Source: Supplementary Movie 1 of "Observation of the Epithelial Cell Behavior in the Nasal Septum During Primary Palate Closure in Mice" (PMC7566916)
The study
The authors culture upper-jaw explants from mouse embryos and use live imaging, electron microscopy and tissue staining to study the surface epithelium of the primary palate and nasal septum, where the secondary palate normally fuses.

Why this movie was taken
It is the basic live recording of the nasal septum epithelium. The explant is from a K14-GFP embryo at E15.0, with no other treatment stated; both secondary palatal shelves were removed so that the presumptive fusion region can be seen directly. Green is GFP driven by the Keratin 14 promoter, marking epithelial cells. Single panel, fluorescence microscope, explant in a glass-bottomed dish in medium with 0.6% low-melting agarose; 26 z-planes at 10 µm steps were collected. One image every 15 min for 24 h; the printed clock runs from 0:00 to 24:00 (h:min). Scale bar 100 µm. The frames carry no anatomical or orientation labels.

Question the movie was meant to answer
How, if at all, does the GFP-labelled epithelium change in position, arrangement and brightness during culture, where and when?

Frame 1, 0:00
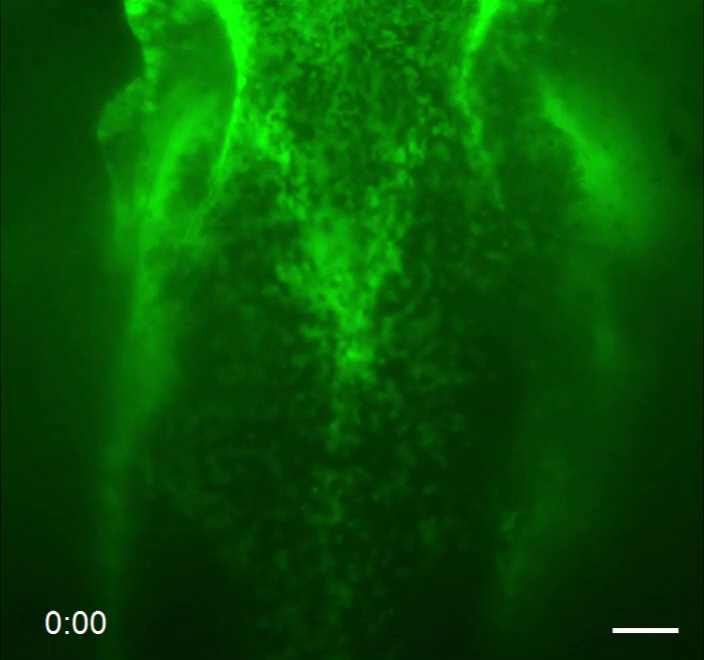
The tissue is the oral-facing epithelium of the primary palate and nasal septum, a thin sheet over mesenchyme. In normal mouse development the palatal shelves elevate around E14.5 and have fused with each other by E15.5. They fuse with the septum only in the anterior region, and the Y-shaped gap between shelves and primary palate closes last, by about E16.5 (PMC5350148). The epithelia adhere into a seam, which is then cleared by some mix of migration, extrusion and apoptosis so the mesenchyme becomes continuous. Here both shelves are gone, so the presumptive fusion surface has no partner. The experiment can therefore ask whether this epithelium rearranges or disappears without shelf contact.

At the start the epithelium is already regionalised. K14-GFP cells form a bright, ragged wedge that narrows to the midline and continues as a sparse, dim trail, while the flanking surface carries only weak, mottled signal. The wedge probably marks the area where the primary palate meets the septum, with the broad end anterior, but the frame has no labels to confirm this. Higher signal there could mean stronger promoter activity, more or thicker cell layers, or both. The dim flanks need not lack epithelium. Smooth bright bands along the sides are probably folded or edge-on epithelium, blurred where they lie out of focus. One frame cannot show whether cells are moving or dying.

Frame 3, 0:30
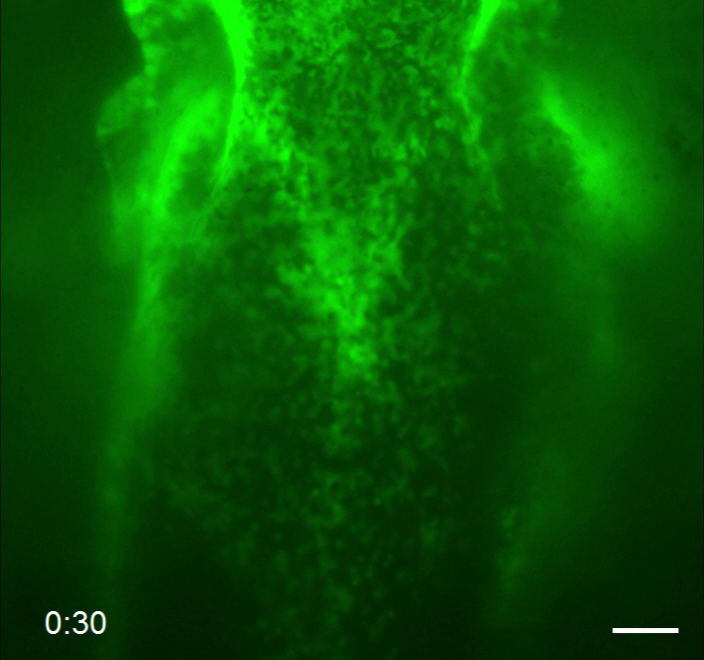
The K14-GFP epithelium keeps its overall arrangement through the first half hour: the wedge, its narrow midline tip and the sparse trail beyond hold their positions. No directed movement of the sheet can be made out, and no part of it is lost. With a 100 µm scale bar, a whole-sheet shift of even a cell diameter or two (roughly 10 to 20 µm) should show, so any collective migration at this stage is slower than that or has not begun.

At finer scale, the mottled signal within the wedge and the flanking epithelium changes its pattern slightly, which could come from small cell shape changes or local jostling, but individual cells cannot be followed at this resolution. The folds at the sides look a little brighter, as does the surrounding haze, so this more likely reflects focus or illumination than rising K14 promoter activity, since new GFP generally takes longer to accumulate.

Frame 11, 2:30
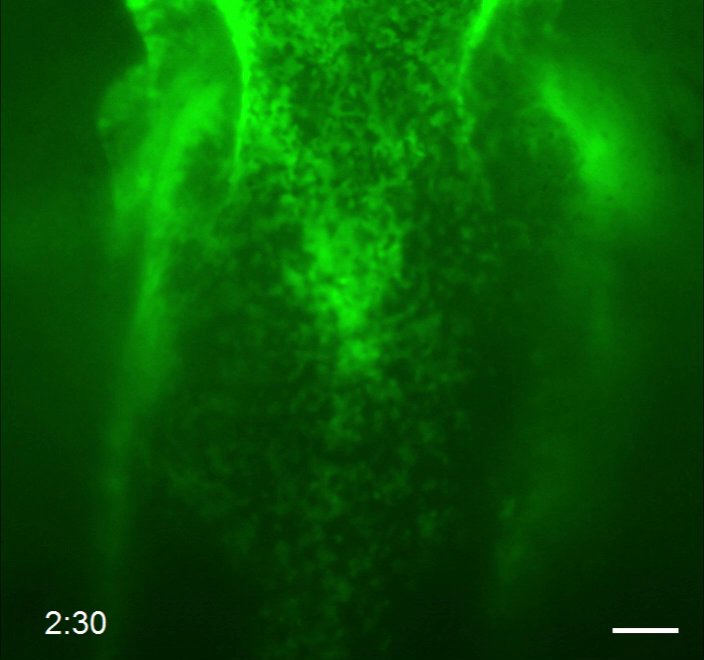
The K14-GFP epithelium begins a slow drawing-together toward the midline and toward the broad end of the wedge. The sharp epithelial edge on the side of the larger fold straightens and its end shifts about 20 µm toward the midline, while the faint strands trailing from it fade. The strands of the opposite edge move the other way, also toward the midline, by about 12 µm. Opposed movement of the two sides rules out simple sideways drift of the explant.

The wedge itself tightens only a little, its ragged flank drawing in by about 5 µm, and its signal looks more even. Along the midline, the tip shifts roughly 8 µm and the sparse trail about 11 µm toward the broad end, which stays in place, so the sheet shortens lengthwise as well. The outer folds shift about 15 µm the same way, so bending or relaxation of the whole explant after shelf removal probably contributes. Active epithelial crawling is possible but unproven.

The wedge's brighter look could reflect cell crowding or a change in focus as easily as more GFP. No region of epithelium is clearly lost. Small clusters of signal can be followed between time points, though their individual cells are not resolved.

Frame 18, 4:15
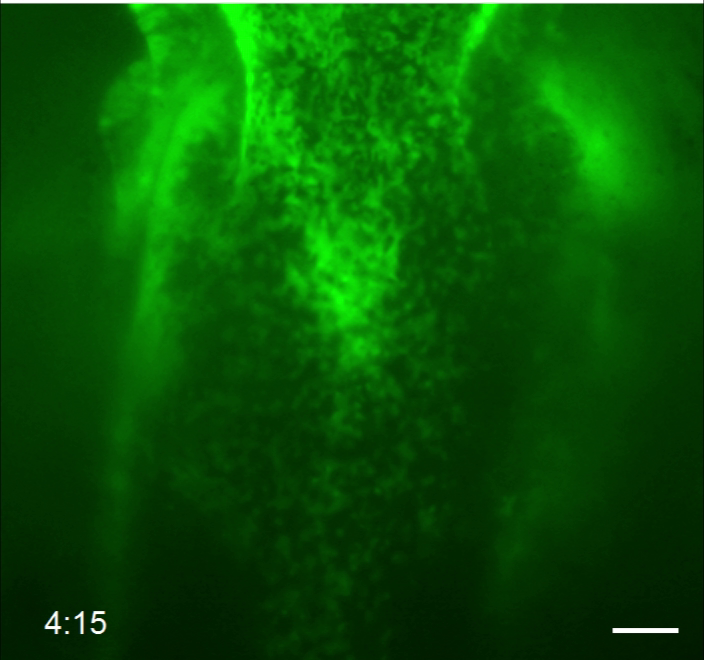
The K14-GFP epithelium goes on compacting slowly from both sides, with no burst of movement. The wedge narrows by about another 10 µm, and the sharp edge nearest its ragged flank creeps a further 8 µm inward. Dim clusters on both flanks move about 5 µm toward the midline, and the opposite edge about 7 µm, so the movement is bilateral. The wedge's tip and the sparse trail also come roughly 10 to 15 µm closer to the broad end, so the posterior part of the field is still being drawn forward rather than holding its place. At only a few micrometres per hour, tissue relaxation or gradual cell packing explains this as well as active migration does.

Between the sharp edge and the wedge, and along the opposite flank, the GFP signal breaks into more distinct specks and short strands. Epithelial cells may be rounding, bunching or loosening from one another, but a small focus change could also sharpen the pattern. No patch of epithelium clearly disappears, so clearance of the presumptive fusion surface is not yet evident.

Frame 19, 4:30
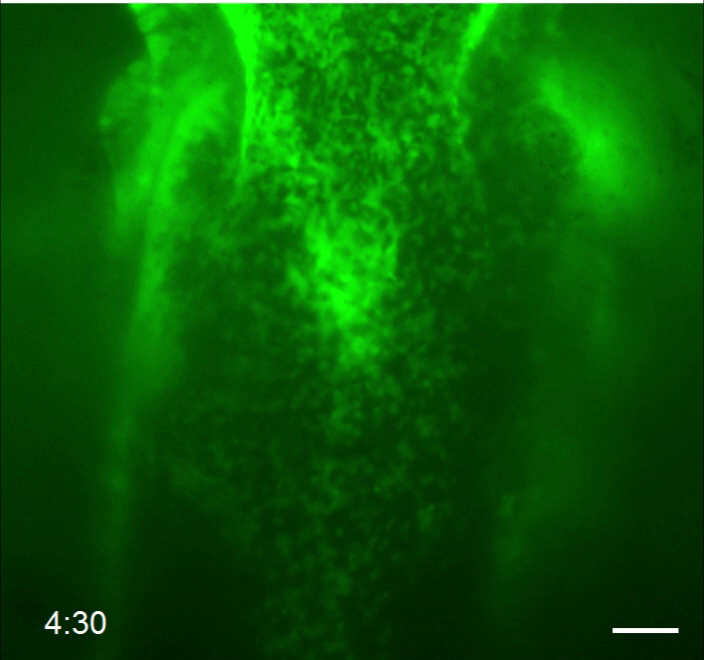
The K14-GFP epithelium barely changes over these 15 minutes. The wedge, its midline tip, the sharp epithelial edge beside it and the sparse trail all stay within a few micrometres of their earlier positions. That fits the slow compaction seen so far, at a few micrometres per hour, and shows no sudden contraction or detachment.

Many of the specks and short strands can be matched between the two time points, including a small dark gap along the wedge's flank and an outlying patch on the opposite side. The mottling therefore probably reflects real, lasting differences in GFP level or thickness among small groups of epithelial cells, which keep their neighbours on this timescale. Slight local changes in its texture could be cell shape change or focus.

The wedge and the outer fold both look marginally brighter, which points to focus or illumination more than new GFP. No epithelium is visibly lost.

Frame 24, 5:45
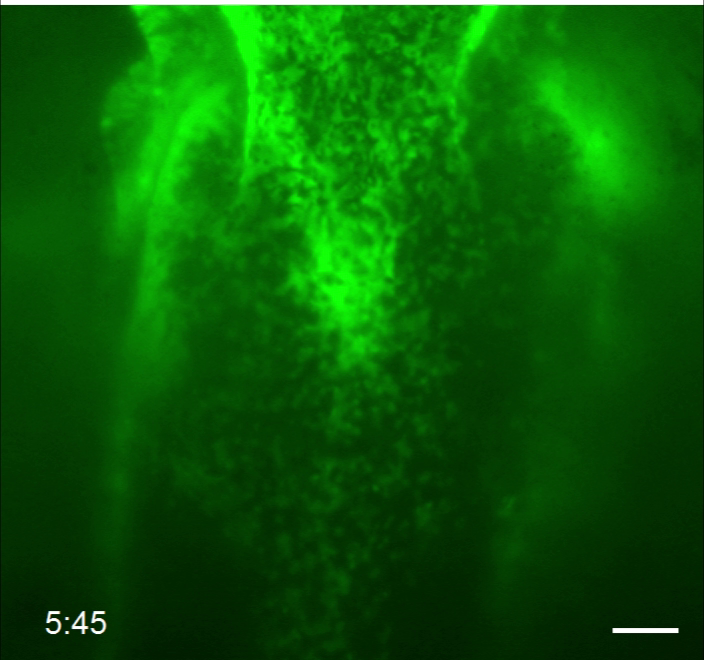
The K14-GFP epithelium keeps tightening from both sides, and a new boundary is taking shape within it. Short strands between the tip of the sharp lateral edge and the broad end of the wedge gradually line up into a shallow arch, separating the bright, textured epithelium from the dim flank. The sharp edge and these strands move only about 5 µm toward the midline, and clusters on the opposite flank move 5 to 7 µm to meet them. The wedge narrows by about 5 µm and joins more continuously with the bright tissue at its broad end. Its tip shifts only about 3 µm.

Epithelial cells probably elongate or bunch along this arch under tension. A shallow fold would look similar, and a contractile actomyosin cable is possible, but GFP alone cannot distinguish them. The opposite side shows no comparable arch, so the two sides differ in how cells are arranged even though both converge at similar speed. The flanks keep both their brightness and their specks, so nothing here suggests cell loss.

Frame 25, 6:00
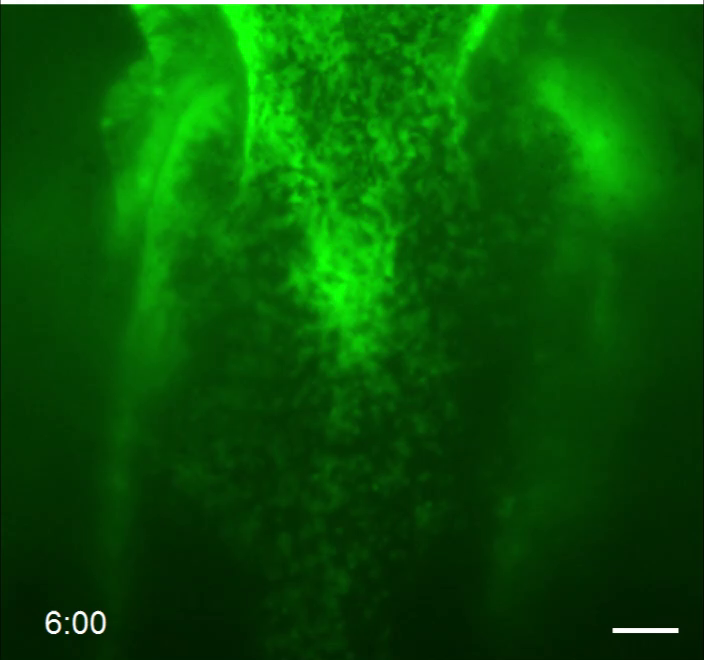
The K14-GFP epithelium holds its arrangement over these 15 minutes. The wedge, its midline tip, the sharp lateral edge and the trail stay put to within a few micrometres, and many strands and small dark gaps in and around the wedge can be matched one to one. Small groups of epithelial cells therefore mostly keep their neighbours, and the compaction remains too slow to register in a single interval.

The boundary between the sharp edge and the wedge persists, but as short, separate strands rather than a smoother, more continuous arch. That gives no added support for a contractile cable, which I raised earlier as one possibility; uneven cell bunching or a shallow fold fits at least as well.

The whole field dims in a single step, and the fine texture of the tip, trail and flanks softens while the broad end stays nearly as sharp. So abrupt and widespread a change points to focus or illumination rather than falling K14 promoter activity. No epithelium is visibly lost.

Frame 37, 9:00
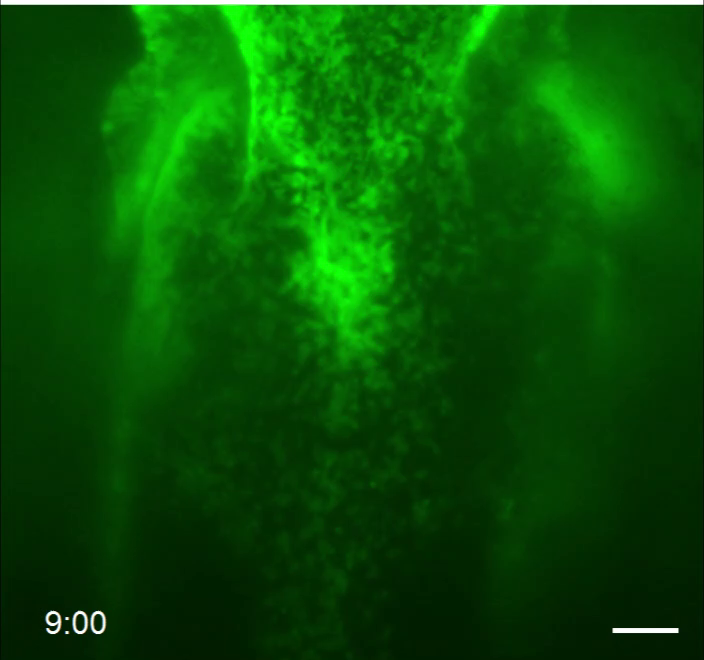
The K14-GFP epithelium keeps condensing slowly, and the wedge increasingly resembles a compact island. Its signal concentrates in the central body, while the part tapering toward the midline tip thins and breaks into separate specks. The wedge and its tip move about 5 to 7 µm closer to the broad end, without a sudden step. Cells are therefore being drawn along the midline as well as from the sides, although the thinning at the tip could also be uneven signal loss or softer focus.

Between the wedge and the sharp lateral edge, short strands gather into brighter clumps, while that edge moves only about 4 µm inward. On the opposite side the epithelium moves faster, about 7 to 9 µm toward the midline, and a curved strand continuing from the opposite edge is clearer. Convergence is thus bilateral and now led by the opposite side.

The flanks and trail dim slightly, but so do the outer folds and the empty surroundings, so illumination, bleaching or focus explains this best. Many specks persist, and neither cell death nor clearance of the fusion surface is evident.

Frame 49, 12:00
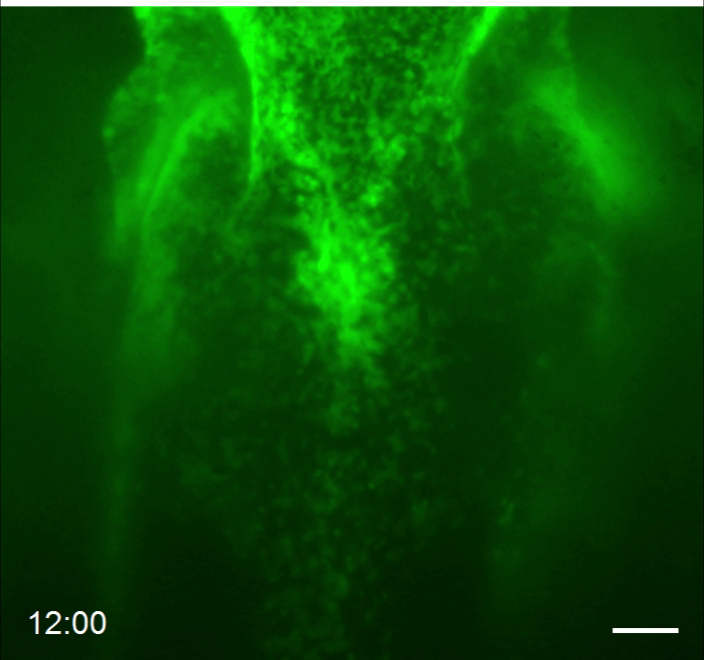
The K14-GFP epithelium keeps drawing in from the sides, gradually and without a sudden step. Clusters on both flanks move about 6 to 7 µm toward the midline, roughly 2 µm per hour. The wedge's ragged flank moves with them by about 6 µm, its opposite flank by about 3 µm, and its tip hardly at all. Movement along the midline toward the broad end, seen until 9:00, has nearly paused.

The clearest change is between the wedge and the sharp lateral edge. Loose strands there gather into a thicker diagonal bridge and the space beside it darkens, so bright epithelium now funnels into the wedge. The upper part of the bright region narrows by about 15 µm. Several strands form loops a few tens of micrometres across around dim centres. These are too large for single cells and are probably cell clusters bordering thin or GFP-poor patches, though small folds could look similar.

Local convergence explains the bridge and darker space together, but some GFP loss at the margin is possible. The sparse trail persists, so wholesale clearance is not evident.

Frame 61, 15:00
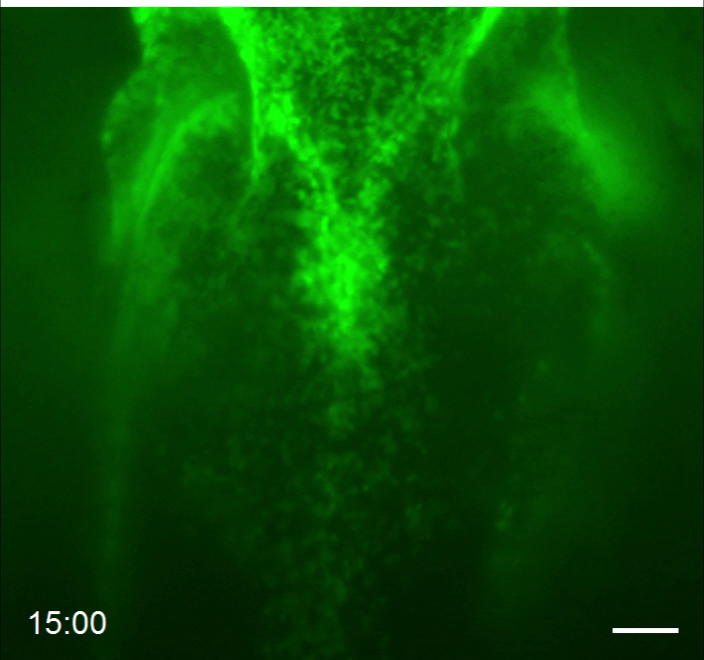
The K14-GFP epithelium is condensing into a Y: two bright arms run from the broad end and meet in the midline wedge. The diagonal bridge on the larger-fold side becomes denser and narrower, its root beside the sharp edge gathers into a bright clump most obvious from about 14:00, and many of the loops close up. On the opposite side, scattered clusters line up into a thinner matching arm. That side now moves fastest: its dim flank clusters travel about 14 µm toward the midline, close to 5 µm per hour, against about 7 µm on the larger-fold side. The field between the arms keeps its brightness, so it looks dark only beside the condensing arms.

The wedge's opposite flank draws in by about 11 µm, while its tip and the sharp edge hardly move. The sparse trail shifts about 8 µm away from the broad end, so the sheet is no longer shortening along the midline. In mice the gap between primary and secondary palate is Y-shaped (PMC5350148), so cells may be bunching along those margins, perhaps under tension, though a deepening furrow would give similar bright lines.

The trail does not fade. Small clusters keep their identity as they move, which favours collective migration or tissue contraction over GFP loss as the source of the dark flanks, though some loss is possible.

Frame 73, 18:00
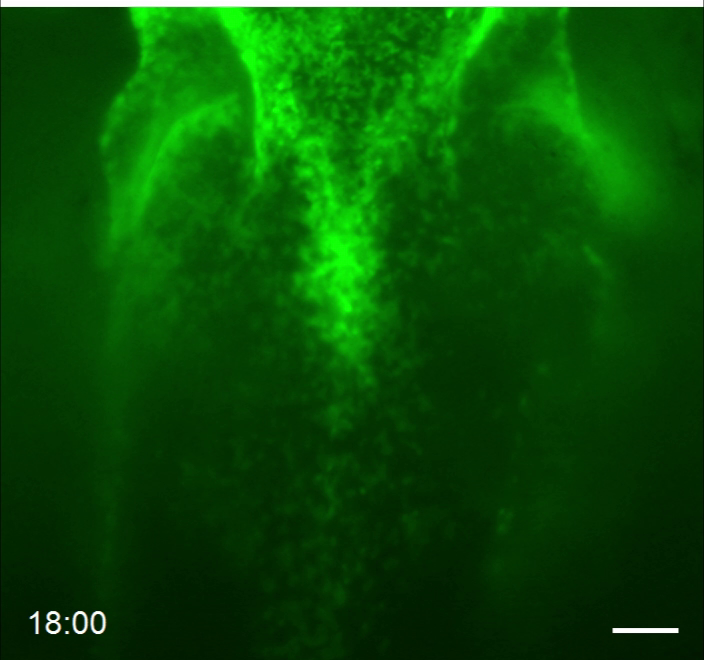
The K14-GFP epithelium goes on converging while the Y's arms loosen. The stem narrows by 15 to 20 µm, its largest change in any three hours so far, mostly because its opposite flank draws in by about 14 µm; the ragged flank adds about 5 µm. Dim clusters on the opposite flank travel about 11 µm inward and those on the larger-fold side about 7 µm. The tip and the sharp edge hold still, and the sparse trail slips about 6 µm further from the broad end.

The arm on the larger-fold side keeps its dense diagonal line until about 16:30, then frays. By 18:00 the bright clump at its root beside the sharp edge has broken into small specks and dimmed, and a gap partly separates it from the arm, whose remaining part runs more nearly along the midline. The opposite arm spreads into a broader mesh of strands, while signal starts to build up in the notch where the arms meet.

Cells probably shift out of the arms toward the stem or exchange neighbours there. A stable, deepening furrow, which I suggested at 15:00, now looks less likely. Specks in the clump could be rounding cells or fragments of dying ones, but GFP alone cannot tell. Fewer specks remain on both flanks, mainly because clusters have moved inward and faded. The dim trail persists.

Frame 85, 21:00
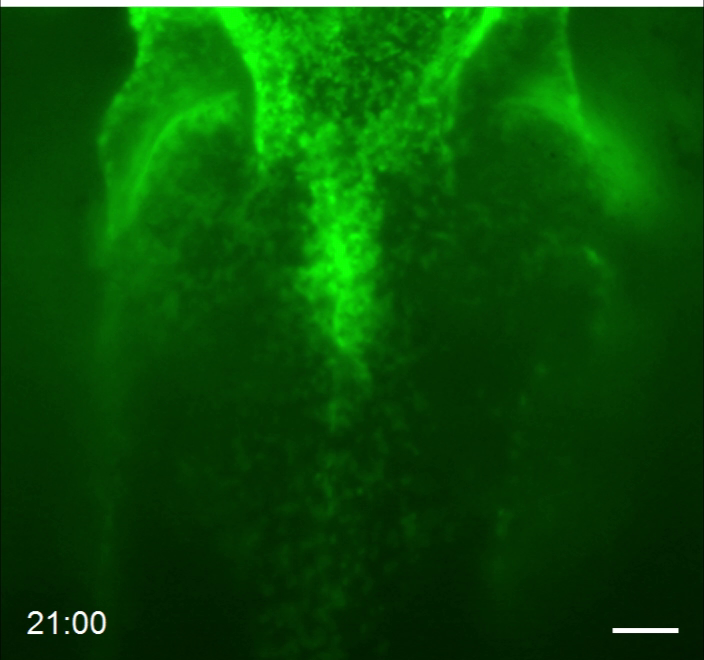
The K14-GFP epithelium consolidates along the midline, filling in the fork of the Y so that the stem becomes a nearly parallel-sided column. From about 18:30 bright signal occupies the notch where the arms meet, and the fork retreats roughly 50 µm toward the broad end. The arm on the larger-fold side shortens into a blunt junction beside the sharp edge, while the opposite arm becomes a denser, broader mesh. The loosening at 18:00 therefore looks less like simple relaxation and more like a step in reshaping the arms into the stem.

The stem, its tip and the clusters on both flanks all move about 5 to 8 µm toward the broad end, while the flank clusters also move 6 to 8 µm toward the midline. This oblique flow carries cells toward the fork but covers far less than 50 µm, so cells from the arms probably also converge and pack there. Local thickening or stronger GFP would look similar.

Near the midline tip, the loose fringe thins and leaves a sharper point, as the tip shifts about 6 µm away from a trail that stays put. Cells could be drawn in or losing signal. The flanks hold still fewer specks, but the trail persists, so the sheet is remodelling without evident wholesale clearance.

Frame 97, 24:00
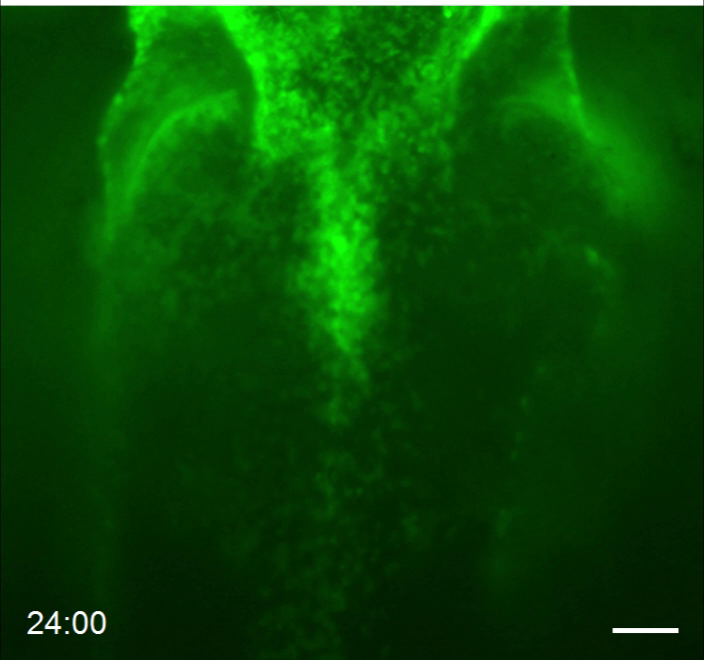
The K14-GFP epithelium keeps remodelling where the arms meet the midline stem, while slow convergence continues elsewhere. The stem's neck narrows by about 15 µm, clearest after about 22:30, and slides roughly 9 µm toward the broad end. Clusters on both flanks still move about 5 µm toward the midline and 5 to 8 µm toward the broad end. The fork stays filled up to the level reached at 21:00; a narrow, shallow cleft sharpens just above it, between the two arms. The gain in the stem has therefore lasted.

Beside the sharp lateral edge, loose strands become a denser, blunt-ended block with a cleaner border against the dim flank. Cells there probably bunch locally, perhaps under tension along the margin, although thickening or a fold remains possible.

The stem's tip shifts only 1 to 3 µm and its signal dims slightly, as do the outer folds, so bleaching or focus could contribute. After 24 h without shelf contact, this epithelium has converged on the midline from both sides and formed a narrow column. The flanks beside it now hold about a third to a half of the specks they had at the start, while the trail keeps its number. No sharp-edged, GFP-free hole has opened. Cells left the flanks at least partly by moving, but GFP alone cannot exclude scattered death or extrusion.

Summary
The oral-facing epithelium of the primary palate and nasal septum lies over mesenchyme. In normal development it meets the palatal shelves, and the resulting seam is then cleared. Here, with no shelves to meet, the K14-GFP epithelium converges slowly on the midline over 24 h. At 0:00 it forms a ragged wedge about 190 µm across, tapering to a midline trail. By 4:15 one sharp lateral edge has shifted about 30 µm inward, the fastest part of that edge's movement, and the posterior field has been drawn toward the broad end. Strands then gather between the edges and the wedge, forming a Y by 15:00. Convergence peaks on one side at 12:00 to 18:00, when dim flank clusters travel 4 to 5 µm per hour. The arms loosen by 18:00, and by 21:00 the fork has filled over about 50 µm and stays filled. What remains is a midline column, about 100 µm across in its upper part and 120 µm at its widest. Collective migration or tissue tension would explain the movement. Folding, thickening or uneven GFP loss could contribute.

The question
Yes for position and arrangement, partly for brightness. The epithelium rearranges without shelf contact. Clusters that can be followed from 0:30 to 24:00 move about 40 µm toward the midline on the side of the larger fold and about 70 µm on the other, and both sets also move 30 to 40 µm toward the broad end. The broad end itself stays almost in place, and the column's tip comes roughly 35 µm closer to it, over half of this in the first six hours. The outer folds took part in that early shift, so some of it may be bending of the explant. The posterior trail moves toward the broad end until about 9:00, then mostly back. Brightness becomes concentrated in the column. The flanks beside it lose half to two thirds of their specks, mostly after about 14:00, while the trail keeps its number. Much of the flank loss is clusters moving to the edge of the column, but those clusters also lose about half their contrast. The movie cannot show whether some cells died, were extruded, lowered GFP or left focus, because the clusters are not resolved into cells.

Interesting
First, the flow is bilateral and coherent, though the arms form unevenly. I am confident of the movement, not of its motor. In unpaired palatal shelves carrying the same reporter, the epithelium also moves as a mass without a partner, and a ROCK inhibitor reduces this (PMC6562562). The same inhibitor, or blebbistatin, would test it here, with laser cuts to read tension.

Second, the flanks empty gradually, with no sharp-edged GFP-free hole. In the paper's secondary palate movie, holes with clear borders open within a few hours. The septal epithelium may thin or crowd toward the midline rather than tear open. I am moderately sure of the contrast, less of its meaning. A nuclear reporter with a live caspase sensor, then scanning electron microscopy of the flanks, would separate movement, death and fading.

Third, the fork fills by about 50 µm while the cells around it flow toward the broad end by less than 10 µm. Packing, thickening or stronger GFP must supply the rest. In mice the gap between primary and secondary palate is Y-shaped and closes last (PMC5350148), so the Y may mark that margin; this is a guess. Confocal sections through the fork at 15:00 and 21:00 would show which.

